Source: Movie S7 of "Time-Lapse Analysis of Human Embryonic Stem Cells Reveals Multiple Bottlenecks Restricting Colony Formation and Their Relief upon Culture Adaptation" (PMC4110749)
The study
The authors film single human embryonic stem cells after they are dissociated and replated, track them, and build lineage trees. They compare karyotypically normal sublines with karyotypically abnormal, culture-adapted ones, and ask how survival, division, movement and cell:cell contact relate to colony formation.

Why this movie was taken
It is the high-density example for the motility analysis. The cells are the normal subline H7.s14, plated as single cells at high density (10,600 cells/cm2 in the paper). It is a single panel of greyscale transmitted-light images with no fluorescent marker. Outlines are the computer segmentation of tracked cells and the coloured numbers are cell labels; what the colours mean is not stated, and not every object in the field is outlined. The printed clock runs from 00:00 to 12:00 h after plating, one frame every 10 min. No scale bar is given.

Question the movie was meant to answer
At high plating density, what do individual normal cells do over the first 12 h, how far do they move, and do the cells found next to each other at the end share a founder cell or not?

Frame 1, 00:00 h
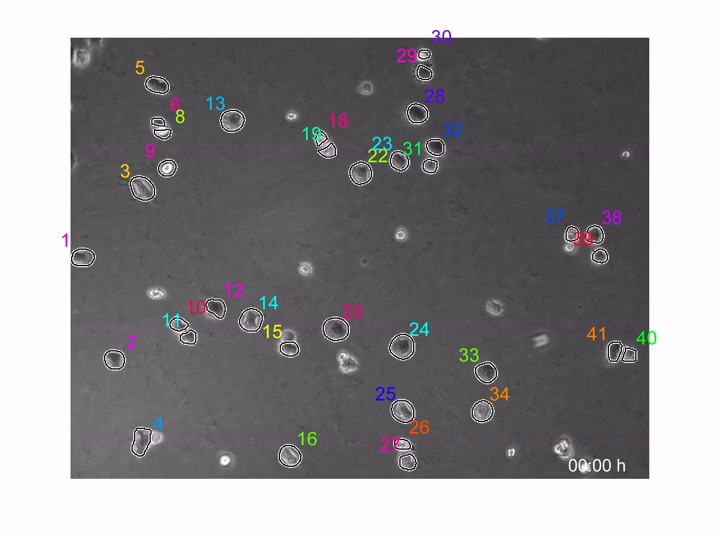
These are human embryonic stem cells of the normal H7.s14 subline, stripped of their neighbours and plated singly. They are epithelial cells that normally live in tight colonies joined by E-cadherin. From other work, losing those contacts drives ROCK-dependent actomyosin contraction, blebbing and often death, so a lone cell must grip the substrate through integrins, spread, crawl and regain contact or divide. The experiment asks how a colony starts at high density: do neighbours descend from one founder, or do unrelated cells meet and stay together?

At clock zero the cells look at an early stage of attachment. Most tracked cells, such as 13, 20 and 24, are round or oval with no obvious lamellipodia, so they have not yet polarised for migration. Their darker, greyish bodies suggest that some have begun to flatten, whereas cell 9 is still compact and refractile. Several unoutlined bright or ragged bodies are probably dying cells or fragments.

The cells are not all alone: 18 and 19, 10 and 11, and 40 and 41 already touch or nearly touch. They could be incompletely separated cells, chance neighbours or sisters from a recent division. One frame cannot tell, so adjacency here is not evidence of shared ancestry. Most other cells have several cell diameters of open substrate to cross before meeting anyone.

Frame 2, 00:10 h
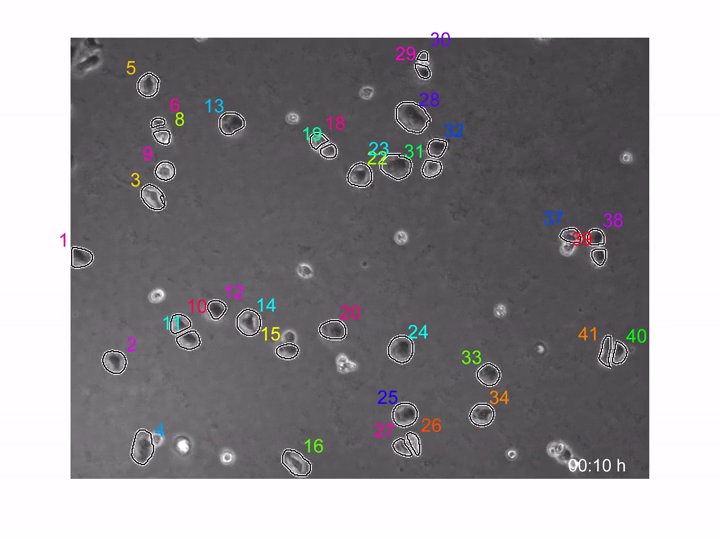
The cells are gripping the substrate and starting to spread, with some shape changes already visible after ten minutes. Cells 28 and 23 cover clearly more area, and cell 9 has lost most of its bright, refractile look, as expected of a cell flattening down. Probably integrin adhesions are holding while Rac- and Arp2/3-driven actin pushes out thin lamellae. Cell 16 has gone from round to elongated and 20 from round to oval, which could be early polarisation, but most cells have barely moved from where they were.

The closest pairs changed in a more telling way. Cells 26 and 27 swung from end to end to side by side, while 40 and 41 now lie along a longer, straighter border, and 10 and 11 have broadened against each other. These cells are probably adhering and pulling on one another, plausibly through E-cadherin, although crowded spreading could also flatten a border. Their ancestry stays unresolved. No tracked cell has visibly divided or died.

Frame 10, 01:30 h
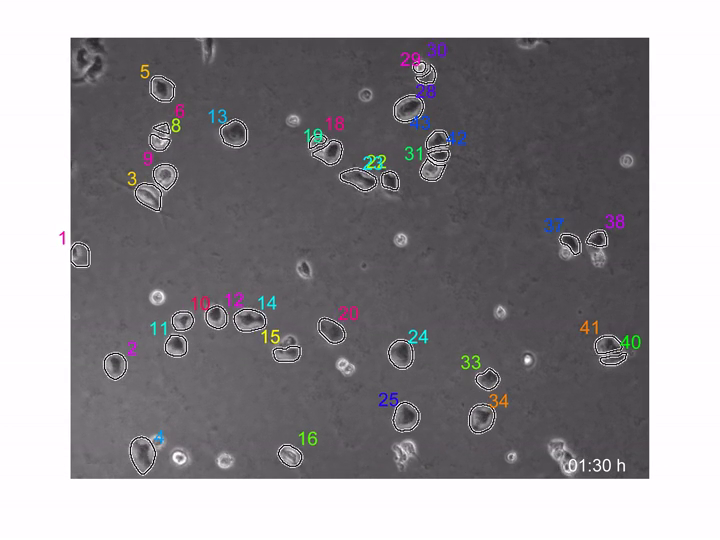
The population is now both losing and gaining cells. Between 00:40 and 00:50 h, cell 32 divided into 42 and 43. This came too soon after plating for 32 to have run a whole cycle here, so it was probably already in late G2 or mitosis. The daughters stay together with 42 lying against 31, giving a three-cell chain of two sisters plus a neighbour of unresolved origin.

Cells 26 and 27 had become ragged by 00:20 h, and 39, beside 38, turned granular by 00:50 h. They are probably dying by actomyosin-driven blebbing and apoptosis, and touching another cell did not save them. The 26/27 rearrangement I read as adhesion was therefore more likely collapse before death.

Survivors mostly move less than a cell diameter, and contacts are reversible: 10 and 11 separate, while 9 meets 3 and 40/41 rotate together. Cell 28 has drawn in again, so its early spreading was probably a protrusion–retraction cycle.

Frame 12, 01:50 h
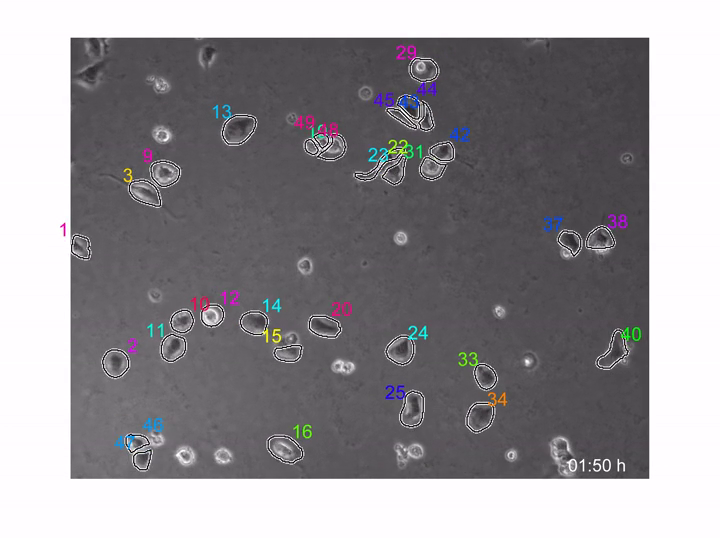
The population is turning over quickly. Cell 28 most convincingly divides: at 01:40 h two bright halves, 44 and 45, sit across a straight border. Its earlier drawing-in may therefore have been preparation for mitosis, not the retraction I inferred. Cell 4 becomes 46/47, and the small cell 18 gives 48/49, but neither parent visibly rounds up, so an outline splitting one cell, or an unseparated pair coming apart, is not excluded. Cell 19, pressed against 48/49, has turned from a spread teardrop into a rounder, brighter body, as expected on entering mitosis.

Cell 5 was still spread at 01:40 h, yet only a ragged bright body remains ten minutes later, and 6/8 give way to a compact refractile one. Both probably detached and died through contractile collapse. Cell 41 ends the same way: a ragged mass lies on 40 by 01:40 h, after the two had been spread side by side. Cell 30 was only ever a small bright bead on 29, and that bead now lies inside 29's outline.

Sisterhood does not guarantee contact: 43 leaves 42 and 31 to lie along 44, putting unrelated cells together. Cell 12 elongates, then turns round and refractile, entering mitosis or detaching. Cell 16 keeps spreading.

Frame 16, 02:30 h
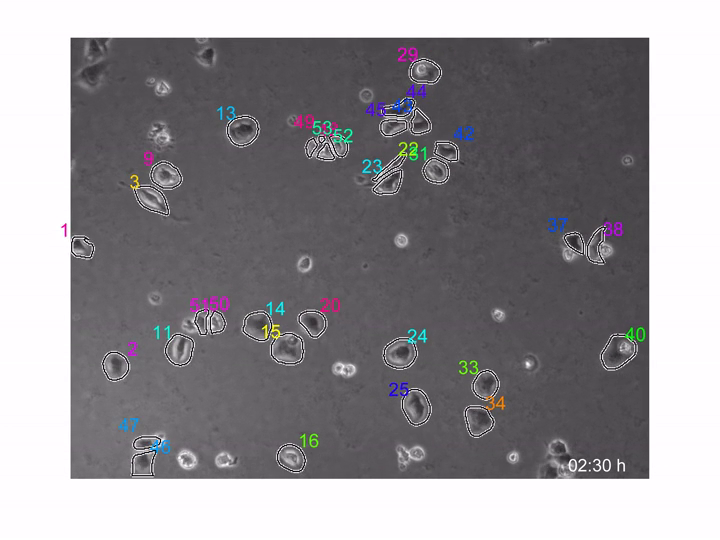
The cells are still dividing while individuals nearby die. Cell 12 was entering mitosis, not detaching: its refractile sphere had split across a straight border into 50 and 51 by 02:00 h. Cell 19, round and bright until 02:10 h, gives 52 and 53 by 02:20 h, and these stay packed with 48 and 49. This is therefore a four-cell group of two apparent sister pairs. Because 18 and 19 already touched at the start, whether the two pairs share an ancestor remains unknown.

Cell 10 was intact against 51 at 02:10 h, but ten minutes later only a ragged body remains. It probably died by contractile blebbing, another sign that contact is no guarantee of survival.

The stretched cell of the 22/23 pair, 22, pulls in its long tail and lies along its partner, probably through rear actomyosin contraction and adhesion release. Cells 46 and 47 remain two distinct bodies, so they are not one cell split by its outline, though 4 could already have been an unseparated pair. Cell 16 has drawn in, so its spreading was reversible. The enlargement of 15 and 40 partly reflects outlines swallowing refractile bodies, on 40 the remains of 41.

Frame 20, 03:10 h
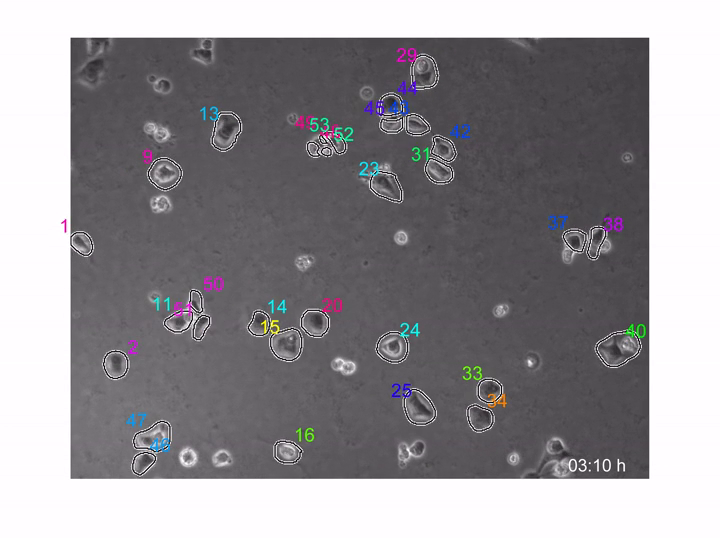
The cells are now losing members without any new division, while one group grows because an outsider joins it. Cell 11 crosses the short gap to reach sisters 50/51 by 03:00 h, as the pair swings from side by side to nearly end to end. Probably actin-driven crawling made the contact and new adhesions rearranged it. The group therefore mixes two sisters with a cell not shown to be related to them.

Cell 3 was still spread beside 9 at 02:50 h, but only a ragged body remains ten minutes later; 9 survives. The thin cell 22 leaves debris beside its partner 23 by 02:50 h, so the tail withdrawal I read as migration was more likely early contractile collapse. Meanwhile 44 broadens but stays against its sister 45, as expected of post-mitotic respreading. Cell 47 also stays with its sister 46, but much of its apparent growth is an attached refractile body now inside its outline. The four-cell group stays tightly packed, while 13 changes shape with little net travel.

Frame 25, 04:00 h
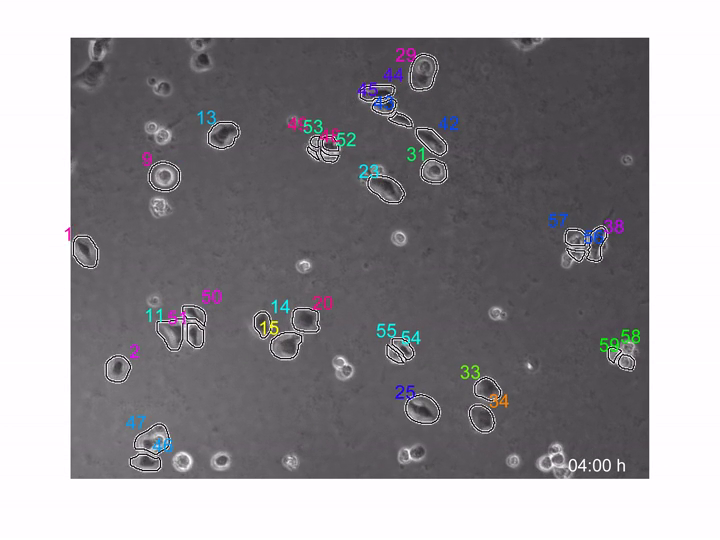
The cells resume dividing while losing one more of their number. Cell 24, round and bright-centred from 03:20 h, splits by 03:50 h into 54 and 55, which face each other across a straight border. Cell 37 rounds up in the same half hour, its body drawing into a bright-rimmed disc, and gives 56 and 57 by 03:50 h; 56 presses against 38, so another group mixes sisters with a neighbour of unresolved origin. Cell 40 also rounds up beside the remains of 41: its flat body becomes a small bright-rimmed disc by 03:50 h, and 58/59 replace it ten minutes later. The shrinkage is therefore mitotic rounding rather than collapse, and the ragged body next to the pair is 41's.

Cell 16 was intact at 03:40 h but is then lost, leaving a ragged body, probably from apoptotic blebbing.

Cells 11, 50 and 51 close their gaps and share straighter borders, plausibly through cadherin adhesion, and 20 moves up to 15. Sisters 42 and 43 stretch end to end, nearly rejoining; sister separation is therefore reversible too. Cells 31 and 9 now look compact like 24 did, perhaps approaching mitosis.

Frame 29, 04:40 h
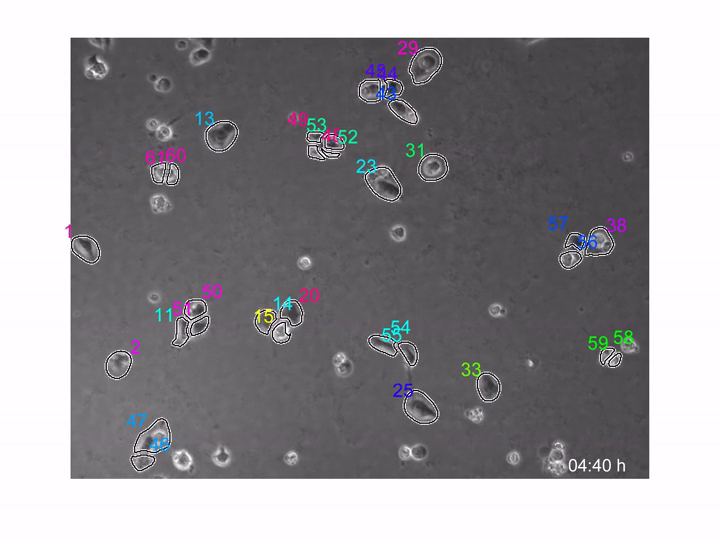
The cells again balance division against death. Cell 9 confirms its predicted mitosis: its compact, bright body splits by 04:20 h into 60 and 61, which remain pressed together. Cell 38 has swollen into a rounded, paler body since 04:30 h, probably entering mitosis beside 56/57. Cell 31 looked similar to 9 but stays round and undivided, so its state is uncertain. Cell 42, which seemed to be rejoining its sister 43, turns ragged by 04:10 h; 34 does the same beside 33 by 04:30 h. Both probably died by apoptotic blebbing, and 33 survives.

Sisters 54 and 55 elongate and spread while still nearly touching, and 55 points a thin tail toward 25. Sisters 44 and 45 swing side by side with 43 against 45, keeping a mixed-origin group. Cells 58 and 59 persist as a tight pair clear of 41's debris.

In the last ten minutes 15 shrinks into a bright body as 14 and 20 close around it. Adhesions probably transmitted its contraction; mitotic rounding or early death could explain it.

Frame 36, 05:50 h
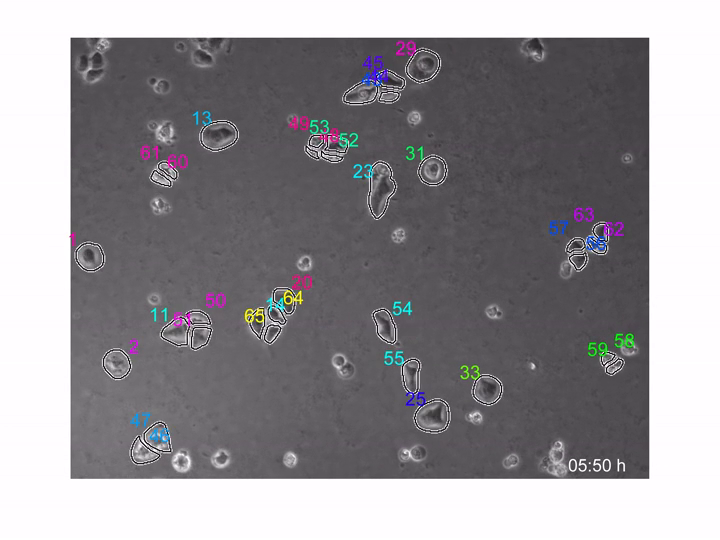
The cells gain two divisions and, for the first time in several intervals, lose no tracked cell. Cell 15's bright rounding was mitosis, not early death: a refractile sphere still stands at 05:00 h, and by 05:10 h sisters 64 and 65 pack against 14 and 20 in a four-cell group of unproven common ancestry. Cell 38 completes its mitosis, giving sisters 62 and 63 by 05:00 h, beside 56/57. Division therefore proceeds while cells keep contact with neighbours.

Sisters 54 and 55 take the opposite course. They draw out end to end by 05:40 h, then separate within ten minutes as 55 stretches almost to 25. Front protrusion and rear contraction probably overcame their adhesion, with 55 leaving a sister for a neighbour not shown to be related.

Cell 11 broadens against 50/51, and 46/47 flatten along a straight border, consistent with spreading and strengthening adhesion. Cell 23 elongates with little net travel in these 70 minutes, though part of its length is the remains of 22 lying inside its outline. Cell 31 remains round and undivided for over an hour, making imminent mitosis less likely.

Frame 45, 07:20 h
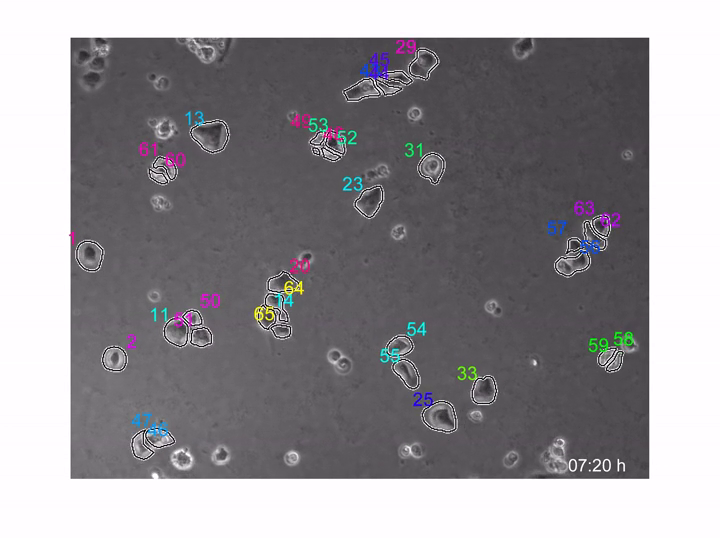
The tracked population holds steady for these 90 minutes, with no visible division or death, and the cells instead rearrange their contacts. The sister exchange begun at 05:50 h proves temporary. Cell 55 touches 25 at 06:00 h, while 54 moves back toward 55, rounding up with a thin tail trailing behind it by 06:20 h. Cell 55 has dropped 25 and lies against 54 by 06:40 h, and the sisters then swivel but stay together. Probably front protrusion and rear contraction drove the return, with cadherin contacts holding the pair afterwards. Whether the cells recognise kin is untestable here; 54 may simply have been the nearest cell.

Pairs 56/57 and 62/63 close up into a four-cell group, while the 43/44/45 chain stretches until 45 nearly touches 29, so short-range spreading brings together cells of unproven common ancestry.

Cell 23 comes away from the remains of 22 by 07:10 h and is compact and angular. Cell 13 also spreads into a triangle with little net travel, and 31 extends a small protrusion, still undivided.

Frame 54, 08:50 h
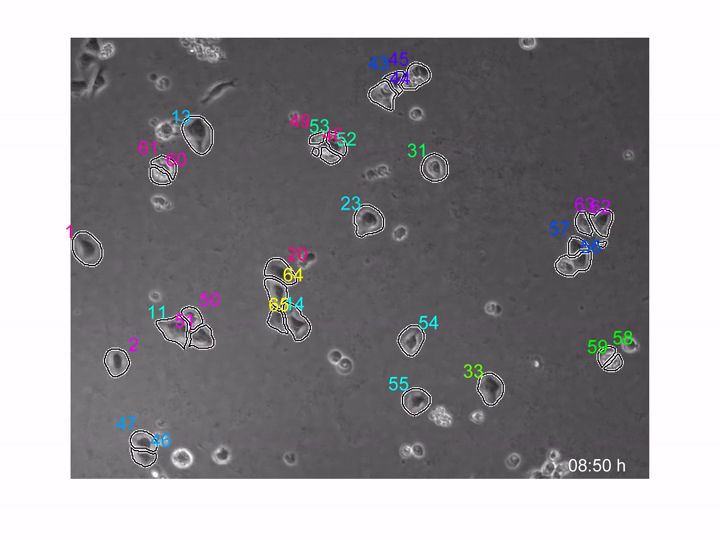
Cell 25 shows that dividing does not secure a lineage. It rounds up by 07:40 h, becomes a refractile sphere, pinches into two lobes by 08:10 h, and by 08:20 h has split into 66 and 67 beside 55. Ten minutes later only a ragged cluster remains, so both daughters probably died by blebbing before they could respread. Their joint loss suggests damage inherited from 25 or a shared failure to re-adhere. Cell 55, touching them, survives.

Sisters 54 and 55 had parted again by 07:40 h, as 55 returned to 25, and they remain apart. This weakens my claim that cadherin contacts were holding the pair.

Cell 29 probably dies too. It touches 45 by 07:40 h and still has a flat body at 07:50 h, but at 08:00 h only a dark sphere with bright fragments is left in its place. From 08:10 h the outline labelled 45 usually covers this granular mass, so 45's own state is hidden, and 43 beside it also looks granular.

Other groups hold together while rearranging: 46/47 pivot, and 14 and 65 broaden side by side, consistent with adhesions that yield as cells spread. Cell 31 withdraws its protrusion, still undivided.

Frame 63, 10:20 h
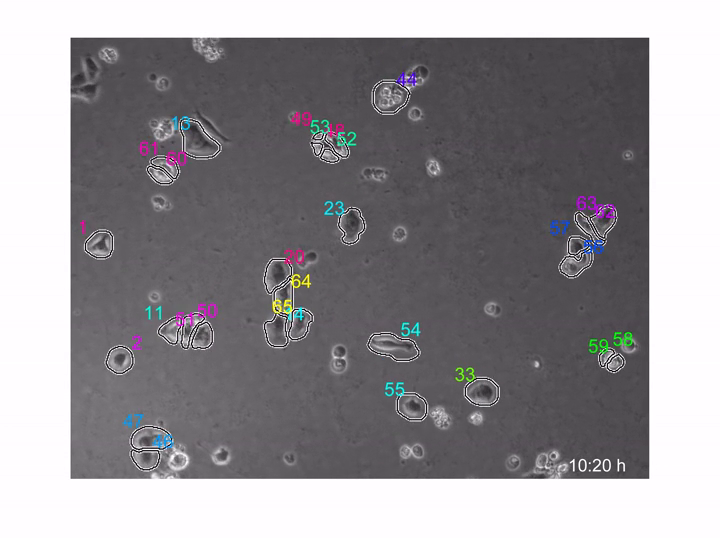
The cells divide no further here, and the losses fall on both isolated and grouped cells. Cell 31 ends in death: by 09:10 h only a ragged body remains, so its hours of staying round probably reflected failure to spread rather than approaching mitosis. In the 43/44/45 group, 45 loses its label by 09:10 h, leaving bright fragments beside the dark sphere where 29 had been, and 43 loses its label by 09:20 h. Both probably died by apoptotic blebbing. Cell 44, still spread at 09:10 h, keeps a label on a rounder mass full of granules; it could be dying as well, or carrying the remains of 43.

Sisters 54 and 55 meet again by 09:20 h, then part as 54 draws out, another brief contact. The 14/20/64/65 group holds better: 64 and 14 narrow by 09:40 h, then extend again without losing their neighbours. Cells 11, 50 and 51 settle into a row with long shared borders, plausibly cadherin-based.

An unoutlined spindle-shaped cell, perhaps differentiated, crawls up to 13, which elongates and then broadens. Cell 23 shrinks and grows a lobe, either retraction or early blebbing.

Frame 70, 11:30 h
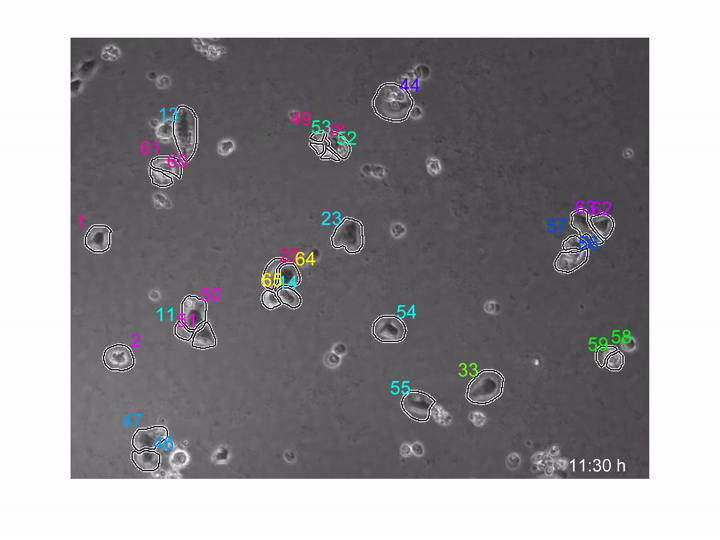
The cells add no divisions and show no clear new tracked death; instead, their groups pull inward. The 14/20/64/65 group first reaches outward, with 65 and 14 extending at 10:40 h, then collapses from a chain into a tight cluster between 11:00 and 11:30 h. Cell 14 changes most, from broad and round at 10:50 h to small and bright by 11:10 h, so mitotic rounding could contribute as well as ordinary actomyosin shortening. Contacts hold throughout, probably through E-cadherin, and keep the sisters 64/65 with neighbours of unproven ancestry.

Cells 11, 50 and 51 fold from a row into a triangle, but the upper cell, 50, has become lumpy and bright, so early blebbing may contribute.

The spindle-shaped neighbour pulls away from 13, then rounds up by 11:10 h, either detaching, dying or entering mitosis. Cell 13 narrows and reaches toward 60. Cell 54 draws in without rejoining 55.

Cell 23 spreads again, so its lobe was protrusion or retraction rather than blebbing. Cell 44 looks alive after all: at 11:20 h a flat, spread body is outlined with granules lying outside it, so those granules are probably the remains of a neighbour.

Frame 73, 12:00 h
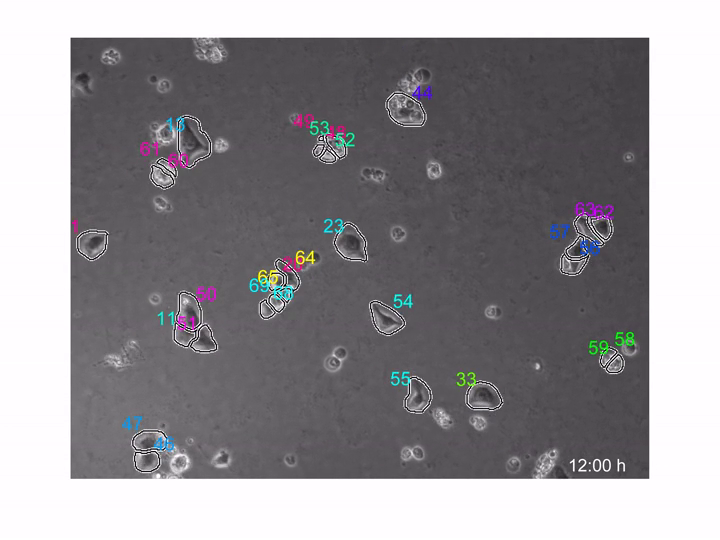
The cells end the 12 h with one more division and one more tracked death. Cell 14 divides: by 11:50 h 68 and 69 replace it, two halves across a straight border that stay against 64, 65 and 20. Its bright rounding was therefore mitotic, and part of the group's compaction was that rounding. The group reopens into a chain by 12:00 h without losing contact. Isolated cell 2 becomes a ragged body by 11:40 h and then scatters, probably through apoptotic blebbing. The untracked spindle-shaped cell that had rounded up beside 13 is also ragged by 11:50 h, so it was probably dying, not dividing.

Cells 13, 23, 54 and 1 spread into angular shapes with little net travel, probably through actin protrusion, and 54 stays apart from 55. Cell 50 remains spread, so its bright lump was probably attached debris, not early blebbing.

Both origins coexist at the end. Pairs 46/47, 58/59 and 60/61 are apparent sisters, whereas 11 with 50/51 and the 20/64/65/68/69 group join separately plated founders. At this density, adjacency is a poor guide to clonality.

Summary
The freshly plated normal cells attach, spread and crawl while losing some of their number. Contacts form, slide and break, probably through integrin grip, actin protrusion and cadherin adhesion. Labels fall from 36 to 29, and 18 of the 36 founders still have labelled descendants at 12:00 h. Fourteen divisions are tracked; those of 4 and 18 are least certain because neither parent visibly rounded. Twelve fall between 00:40 and 05:10 h; the others are 25 by 08:20 h and 14 by 11:50 h. Mitosis proceeds in contact with neighbours, as in 15 by 05:10 h. Ragged bodies, probably apoptotic, appear from 00:20 h (26/27) to 11:40 h (2), among isolated and touching cells alike. Of the 16 founders in the eight tracked pairs touching by 00:10 h, five leave labelled descendants, against 13 of the other 20. Early contact therefore gave no visible protection here, although damaged cells may simply stick together. Cells 20 and 15 converge with 14 by 04:40 h, and their group lasts to the end. Sisters 54 and 55 repeatedly meet and part. By 12:00 h isolated survivors such as 13 and 33 are broadly spread.

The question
The movie answers it partly. Most cells move one or two starting cell diameters or less; 20 and the descendants of 15 shift about three. Cell 23 shifts three to four, more than the small steps in my notes suggested. Without a scale bar, absolute distance is unavailable. Final neighbours have both origins. Pairs 46/47, 58/59 and 60/61 are apparent sisters, whereas 11 with 50/51, 56/57 with 62/63, and 20/64/65/68/69 combine separately tracked founders (compare 00:00, 04:40 and 12:00 h). Sisters 54/55 end apart. Group 48/49/52/53 is unresolved because its founders 18 and 19 touched at the start. Whether these groups become colonies lies beyond 12 h.

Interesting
First, divisions cluster early. In other work, isolated H9 cells first divided at a median of 4.9 h (PMC5428844), so early division is not peculiar to this field. Founders plated in late G2 might divide first, with survivors then occupying G1 or delayed by dissociation stress. I am fairly sure of the timing but unsure of the cause, because 12 h is short and deaths reduce the cells available. A FUCCI reporter filmed for 48 h could separate these explanations.

Second, the 48/49/52/53 group and pairs 58/59 and 60/61 stay compact and nearly stationary for hours, while 13, 33 and 54 spread widely. Strong mutual adhesion might restrain spreading, or these cells might grip the substrate poorly. The difference is clear, its cause speculative. E-cadherin and paxillin imaging, with E-cadherin blocking, would test it.

Third, daughters 66/67 appear to die together within ten minutes of being seen as two separate cells. Inherited damage or failed re-adhesion could explain this. One example makes me unsure; sister-fate correlations with caspase and DNA-damage reporters, with and without ROCK inhibitor, would test it.

